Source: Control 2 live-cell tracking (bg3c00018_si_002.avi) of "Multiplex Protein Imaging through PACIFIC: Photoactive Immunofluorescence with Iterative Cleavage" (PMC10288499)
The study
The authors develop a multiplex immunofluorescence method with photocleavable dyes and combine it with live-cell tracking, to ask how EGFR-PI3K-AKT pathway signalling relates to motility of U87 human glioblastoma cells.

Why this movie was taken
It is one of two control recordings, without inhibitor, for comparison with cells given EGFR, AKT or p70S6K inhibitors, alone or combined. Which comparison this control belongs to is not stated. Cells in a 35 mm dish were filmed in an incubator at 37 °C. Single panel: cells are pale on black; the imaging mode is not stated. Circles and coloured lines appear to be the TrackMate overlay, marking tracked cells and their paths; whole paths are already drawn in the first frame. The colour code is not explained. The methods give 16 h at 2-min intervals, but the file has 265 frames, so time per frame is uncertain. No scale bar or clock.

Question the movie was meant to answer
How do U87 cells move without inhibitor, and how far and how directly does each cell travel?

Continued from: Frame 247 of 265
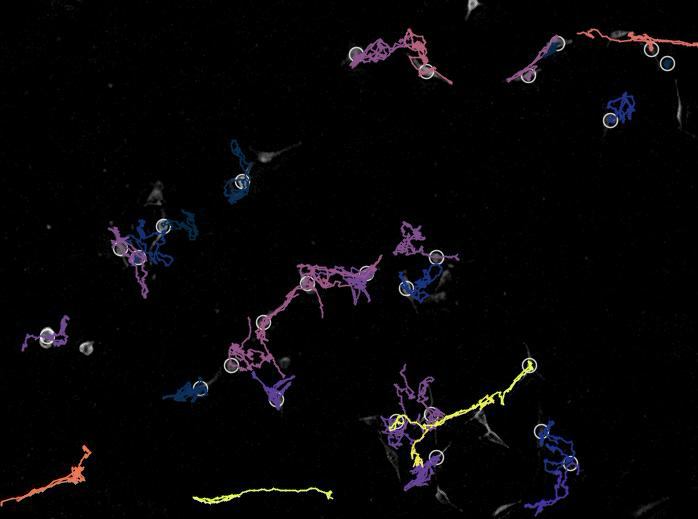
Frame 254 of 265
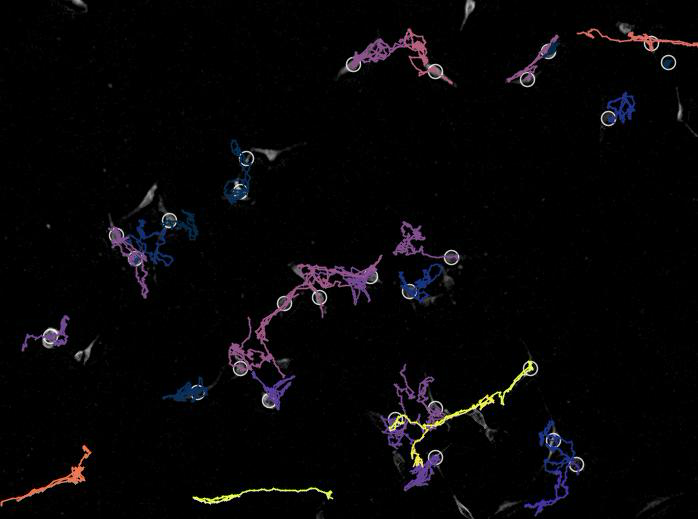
The division at the left edge resolves: the compact outline opens along a cleft into two daughters. One stretches into a spindle with a long process, while the other stays short and rounded against its side. Both are now re-adhering and choosing their own axes, so cytokinesis most likely completed and the single outline before was overlap, although the membranes cannot be followed all the way down. The fanned-out cell above the left group narrows quickly into a spindle, as expected if contraction of its sides leaves one dominant front.

In the central cluster, one tracked cell moves away down a side branch and an untracked body is exposed near where it had been. Overlapping cells separating, or a division, could explain this. The long-path cell also runs steadily back toward the cluster.

The upper-left tracked cell shifts away from its sister while a slender process stretches between them. Late on, a second tracked object appears on that process, probably a thickening rather than a new cell. Right of centre, the upper tracked cell continues its run, then slows.

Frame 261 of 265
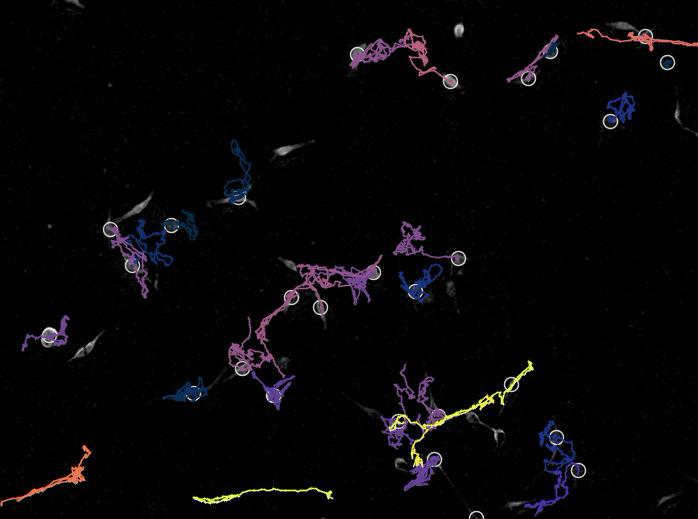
The upper-left sisters lose their connection and both repolarise. The slender process between them thickens briefly, thins in the middle and vanishes within a few frames, and the second tracked object on it disappears at once, so that was a thickening, not a cell. The untracked sister shortens into a compact spindle and edges away, while the tracked cell puts out two processes across the old axis. Tension probably broke or detached the link; a late cytokinetic bridge is possible but cannot be distinguished here.

The left-edge daughters stay together as a pair. At first they lie side by side with a clear gap, each drawn out at its own end; then they come into line and look like one long spindle with two swellings. They seem to share an axis, perhaps the one their mother had occupied.

The straight-path cell reverses and runs back along its route after its stall, so its long-held polarity was not permanent. In the top pair, the right member advances along its leading process. The untracked daughter remaining at the top draws in its process and becomes compact. A spindle leaves at the lower margin, trailing a long thread, probably a retraction fibre.

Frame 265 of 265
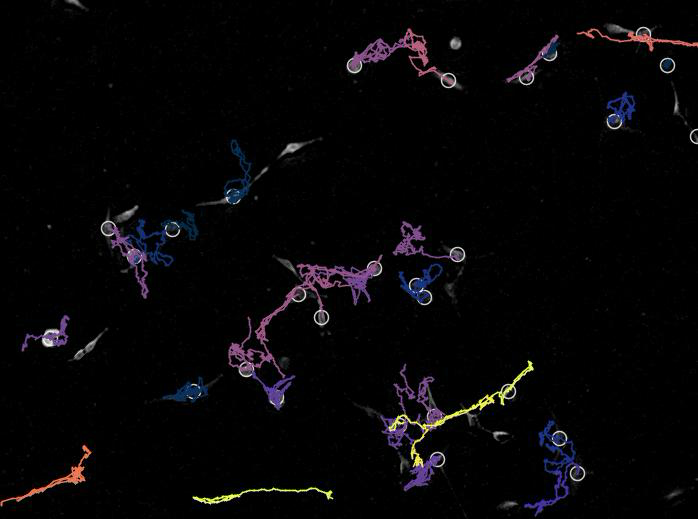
The upper-left cell settles a competition between protrusions and reconnects with its sister. It holds one process away from the sister and two on the near side; the upper near-side process lengthens steadily while the lower vanishes, leaving only a speck. By the end the winner reaches, or nearly reaches, a tail from the sister. Since a link can re-form by outgrowth, the earlier one need not have been a cytokinetic bridge. Actin growth and adhesion probably concentrated in one process, though the body hardly moves yet.

The left-edge daughters are distinct again, two bodies end to end with a narrow neck between them. The spindle above the left group draws in its upper end and becomes compact. The untracked daughter at the top rounds up. The long-path and side-branch cells creep on, and the straight-path cell's return slows. A second tracked object appears right of centre only at the end, so its origin is unresolved.

Without inhibitor, these cells thus stay motile but intermittent, and they keep dividing: frequent polarity switches and retracing make path length exceed net displacement in many, mitotic rounding interrupts others, and a few sustain long, direct runs.

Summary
U87 cells crawl singly by alternating protrusion, pulling and rear release, and they keep dividing. In other mesenchymal cells, actin extends a process, integrins anchor it and actomyosin draws the body along. The shapes here fit that cycle, although no molecule is labelled.

Early on (frames 1–19), one cell slides along a process already laid down, while another switches polarity. Through frames 70–137, cells run, stall and reverse. Losing a process sometimes precedes travel and sometimes produces none.

About a dozen cells round up or become compact and reappear as two bodies. The clearest cleavages are the top cell (157, two linked spindles by 184), the lower cell right of centre (168–174) and the left-edge neighbour (236, two bodies again at 254 and 265). Probable ones include the top pair (by 33), lower-left (about 40), central cluster (68), two in the left group (113–125, 156–185) and upper-left (177–196). More than half fall between about 145 and 200. Daughters often merge into one outline, then crawl apart.

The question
Partly answered. Without inhibitor, U87 cells move intermittently and vary widely. The lower-margin cell (91 to about 145) travels far and directly, then stalls and becomes two bodies. The straight-path track also goes far, but pauses or drifts back (about 145–190), when a second object on it could have caused a swap, then moves out until about 235 and reverses by 261. The tangled cell below the top-right pair stays near its origin. Top-right and lower-left cells retrace their routes (91, 174–196), so path length exceeds displacement.

Absolute distance and speed cannot be given without a scale or certain frame interval. Tracks merge, swap or end at field edges, and usually follow one daughter, so several late untracked spindles are sisters. Mitotic pauses should be separated from migratory ones. This control alone cannot show what EGFR, AKT or p70S6K contributes.

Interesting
1. Cells often retrace routes (174–196, 254, 261). Confined epithelial cells leave footprints that draw them back over visited ground [PMC8257581]; these cells may do the same, or simply flip along one axis. The cause is a guess. Test: stain fibronectin, compare tracks with simulated polarity flips, and replate cells on used dishes.

2. Runs stop before some divisions, and one cell pulls itself two diameters along a process just before rounding (222–229). Whether glioma motility and proliferation truly exclude each other is disputed [PMC5207515]. Test: track with a cell-cycle reporter and compare speed by phase.

3. The lower-left daughter (about 40) joins the round left-edge cell (113), and a cell leaving there divides at 236. That is short for a whole cycle if frames are a few minutes apart, so the emerging cell may be a different one. Confidence is low. Test: film H2B and membrane reporters and follow lineages in three dimensions.

